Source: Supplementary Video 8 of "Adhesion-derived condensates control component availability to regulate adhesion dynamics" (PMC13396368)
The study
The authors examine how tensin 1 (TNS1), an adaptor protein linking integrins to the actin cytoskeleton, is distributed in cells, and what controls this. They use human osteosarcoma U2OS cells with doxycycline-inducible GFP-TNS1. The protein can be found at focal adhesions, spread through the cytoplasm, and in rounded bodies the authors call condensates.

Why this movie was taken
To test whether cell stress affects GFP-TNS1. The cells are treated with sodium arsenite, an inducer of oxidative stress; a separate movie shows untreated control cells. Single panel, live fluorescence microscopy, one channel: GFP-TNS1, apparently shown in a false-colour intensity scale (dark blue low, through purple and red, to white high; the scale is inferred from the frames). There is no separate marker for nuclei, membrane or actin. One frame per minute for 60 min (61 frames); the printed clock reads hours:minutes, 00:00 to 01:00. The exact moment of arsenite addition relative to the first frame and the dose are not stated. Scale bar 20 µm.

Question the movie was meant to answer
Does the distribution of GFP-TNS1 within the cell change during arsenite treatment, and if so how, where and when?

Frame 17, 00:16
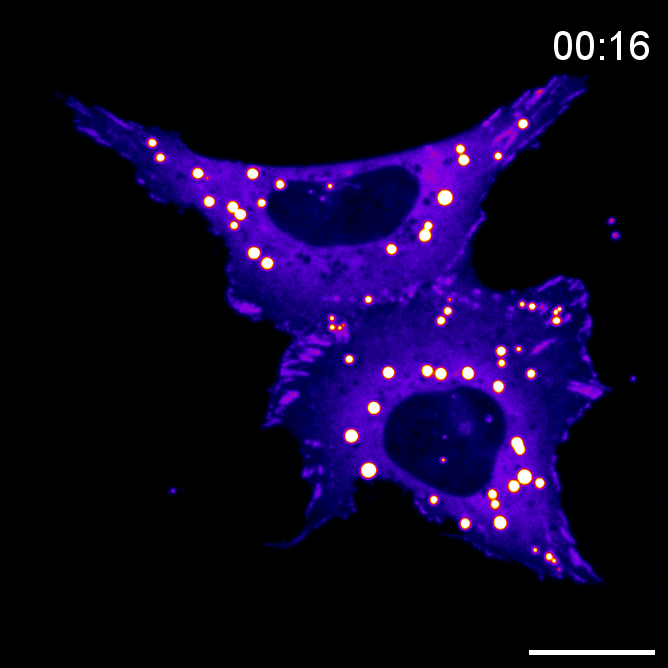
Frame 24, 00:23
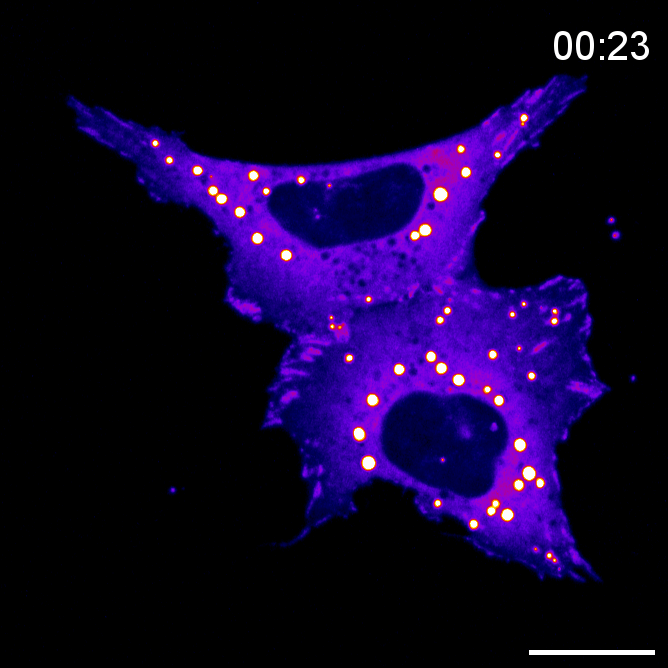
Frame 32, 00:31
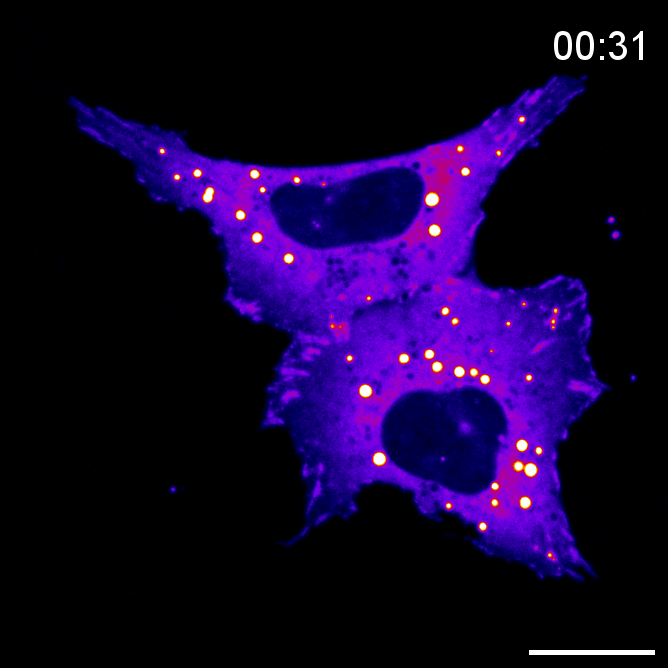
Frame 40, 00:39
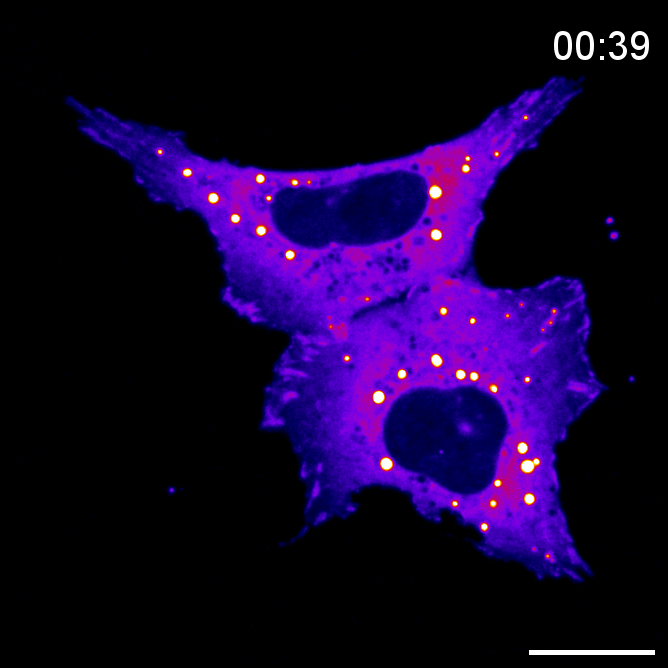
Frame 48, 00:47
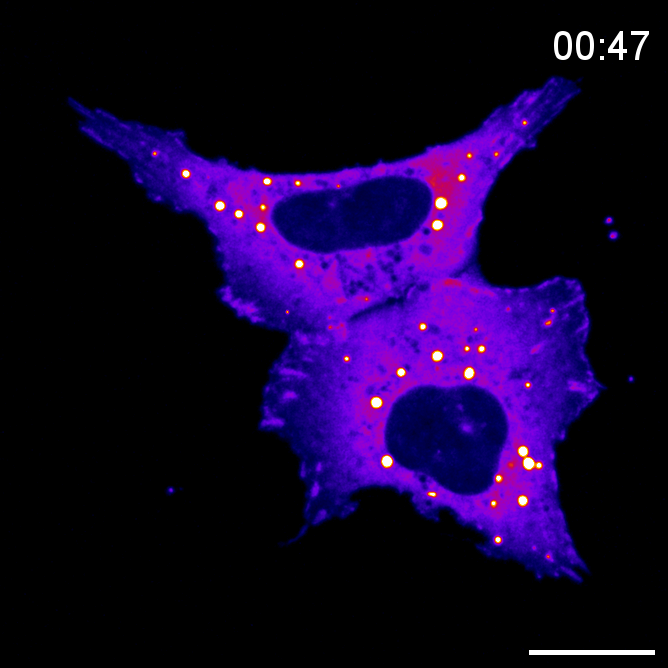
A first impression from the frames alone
The soluble level rises beside surviving condensates, then flattens while they still shrink: the coexistence threshold seems to move. Seen: the cytoplasm brightens from about 00:12 and is nearly flat by 00:36-00:39, yet isolated condensates keep shrinking slowly afterwards and large ones remain at 01:00. Known: in a simple one-component system at fixed interaction strength, the dilute concentration next to droplets stays near one value. Inference: stress raises the saturation concentration to a new value, for example by modifying tensin or a partner, and the system then settles into a new partial equilibrium instead of simply dissolving. The slow late shrinkage under a flat soluble signal would need a small hidden gain, bleaching, or another sink.

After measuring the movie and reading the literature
Stressed cells' tensin droplets shrink, then nearly stall
In both of the two arsenite-treated cells filmed, dissolved tensin roughly doubles while its droplets shrink and then nearly stall with some left over, which fits a raised threshold for droplet formation but does not prove it.

What cannot be tested here comes first. Whether arsenite resets the concentration at which tensin condenses needs unclipped 3D concentrations, or cells with different expression. This movie offers one clipped plane and two cells of similar mean signal. The cause is also not in the movie; it comes from the paper.

What is seen holds in 2 of 2 cells. Cytosolic signal doubles, beginning at 10-11 min and 90% complete by 32-37 min. Clipped condensate area falls to 19% and 25% of its start, and isolated condensates still shrink at 40-50 min (19/21) and, more slowly, at 50-60 min (13/17). In one untreated cell the cytosol fades by about a fifth and condensate area barely changes. In one cell given kinase inhibitors before arsenite, a weak version remains.

The first reader's puzzle was how condensates could shrink under a flat soluble level. Much of it is bookkeeping. Only 14-16% of the loss comes after 39 min. The soluble signal still creeps up by 0.2% per min, or 0.3-0.45% after correcting for fading. The two pools exchange along nearly one line, and the final soluble level lies within 9% of the early trend. Against this, the exchange ratio depends on the contour and correction used, and the fading rate rests on one cell and debris that disagree. A sink is unnecessary rather than excluded.

A further test favoured the first reader. Decay toward a finite residue fits clipped area far better than decay to zero in 2 of 2 cells, and it predicts the last 15 min. In the final 10 min only 2/10 large condensates clearly shrink, against 9/15 smaller ones. So the condensates nearly stall with some left.

Why they stall is open. A raised threshold fits, and the paper's fast FRAP exchange (28 s half-life, but only about half recovering) supports it. An aged, poorly exchanging fraction fits too. At 40-50 min 27/29 condensates were still shrinking and none grew clearly at the end. I give the threshold reading about 0.35.

The source paper already reports the transfer from condensates to cytosol. It plots the ratio over time in 115 cells, still higher at 60 than 40 min, and links it to stress-kinase phosphorylation (model). Supplementary Fig. 11 was unavailable. Kinase-driven dissolution is known in the algal pyrenoid, and a movable coexistence level in theory. What is left is the deceleration to a residue in two cells: a sensible lead, not a finding about tensin in general.

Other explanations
1. The residue is a new coexistence state at a raised threshold (first reader). FOR: dilute x2 beside surviving condensates, 2 of 2; finite-residue fit, 2 of 2; in the last 10 min only 2/10 large condensates still clearly shrink; paper's FRAP half-life of 28 s for the ~49% that recovers is far shorter than the 14-17 min relaxation. AGAINST: at 40-50 min 27/29 condensates of all sizes still shrink; corrected dilute level still rises; none of the late condensates clearly grows at 50-60 min. The first reader's refuter cannot be run: the two cells have similar mean signal (33.3 and 31.7), so shared threshold and 'follows expression' predict the same level. About 40%.
2. The residue is a slow or aged, poorly exchanging fraction. FOR: only ~49% FRAP recovery in 100 s in the paper; also predicts the finite-residue fit. AGAINST: no direct evidence here; no dense-phase measurement. About 35%.
3. Dissolution would finish later. AGAINST: zero-end exponential fits poorly, and the last frames lie even above the finite-residue prediction (bias 14-16 px). About 20%.
4. A hidden sink or synthesis: not required, not excluded. About 5%.
5. Focus, thickness or display drift as sole cause. AGAINST: both comparison movies lack it, debris does not brighten, nuclei stay dark though they rise from 8-12 to 15-18. Under 3%.
6. The dense phase also becomes less concentrated: clipped core at matched size falls 0.64 -> 0.49 (controls 0.66 -> 0.62, 0.64 -> 0.59), but background explains part and the fit depends on assumed blur. Cannot tell.

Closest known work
Nearest: PMC13396368 (source; opened): same cells, same transfer, ratio over time, phosphorylation as cause. Left over: minute-by-minute course in two cells, near-linear exchange between pools, deceleration to a finite residue.
PMC13086578 (KEY1/pyrenoid; opened in part): kinase phosphorylates the linker EPYC1, promotes condensate dissolution, phospho-form enriched in the dilute phase. Same logic; differs in being algal, cell-cycle driven and two-component.
PMC8241490 (theory; opened in part): raising the outside equilibrium fraction reduces droplet volume, and beyond the mean available fraction dissolves all droplets. Same principle as a moving threshold; no tensin data.
Abstract only: PMC4296509 (MEG phosphorylation promotes P-granule disassembly), PMC10348681 (ALIX condensates dissolve and reform on tyrosine phosphorylation), PMC12201949 (p130Cas adhesion-derived condensates).

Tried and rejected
- My first wording, 'slowing as dissolution nears completion': narrowed, because a finite-residue decay clearly beats decay to zero in 2 of 2 cells.
- A required hidden sink: rejected as unnecessary, though exchange ratios vary with contour and correction.
- Coarsening with large condensates growing: not seen; 0/25 grow by more than 2 SE at 50-60 min, 2/29 at 40-50. Rate against size: rho 0.22-0.27 at 40-50 and 50-60, not significant.
- Local dilute level around condensates as a threshold test: correlates with condensate size (rho 0.54-0.74), so thickness or position confounds it.
- Dense-phase dilution from clipped-core fraction: depends on assumed blur.
- Cell-area gain of 2-6%: probably a mask-threshold effect (inference); not used.
- Mann-Whitney p values (e.g. 0.0003 v control) treat condensates in few cells as independent; not relied on.

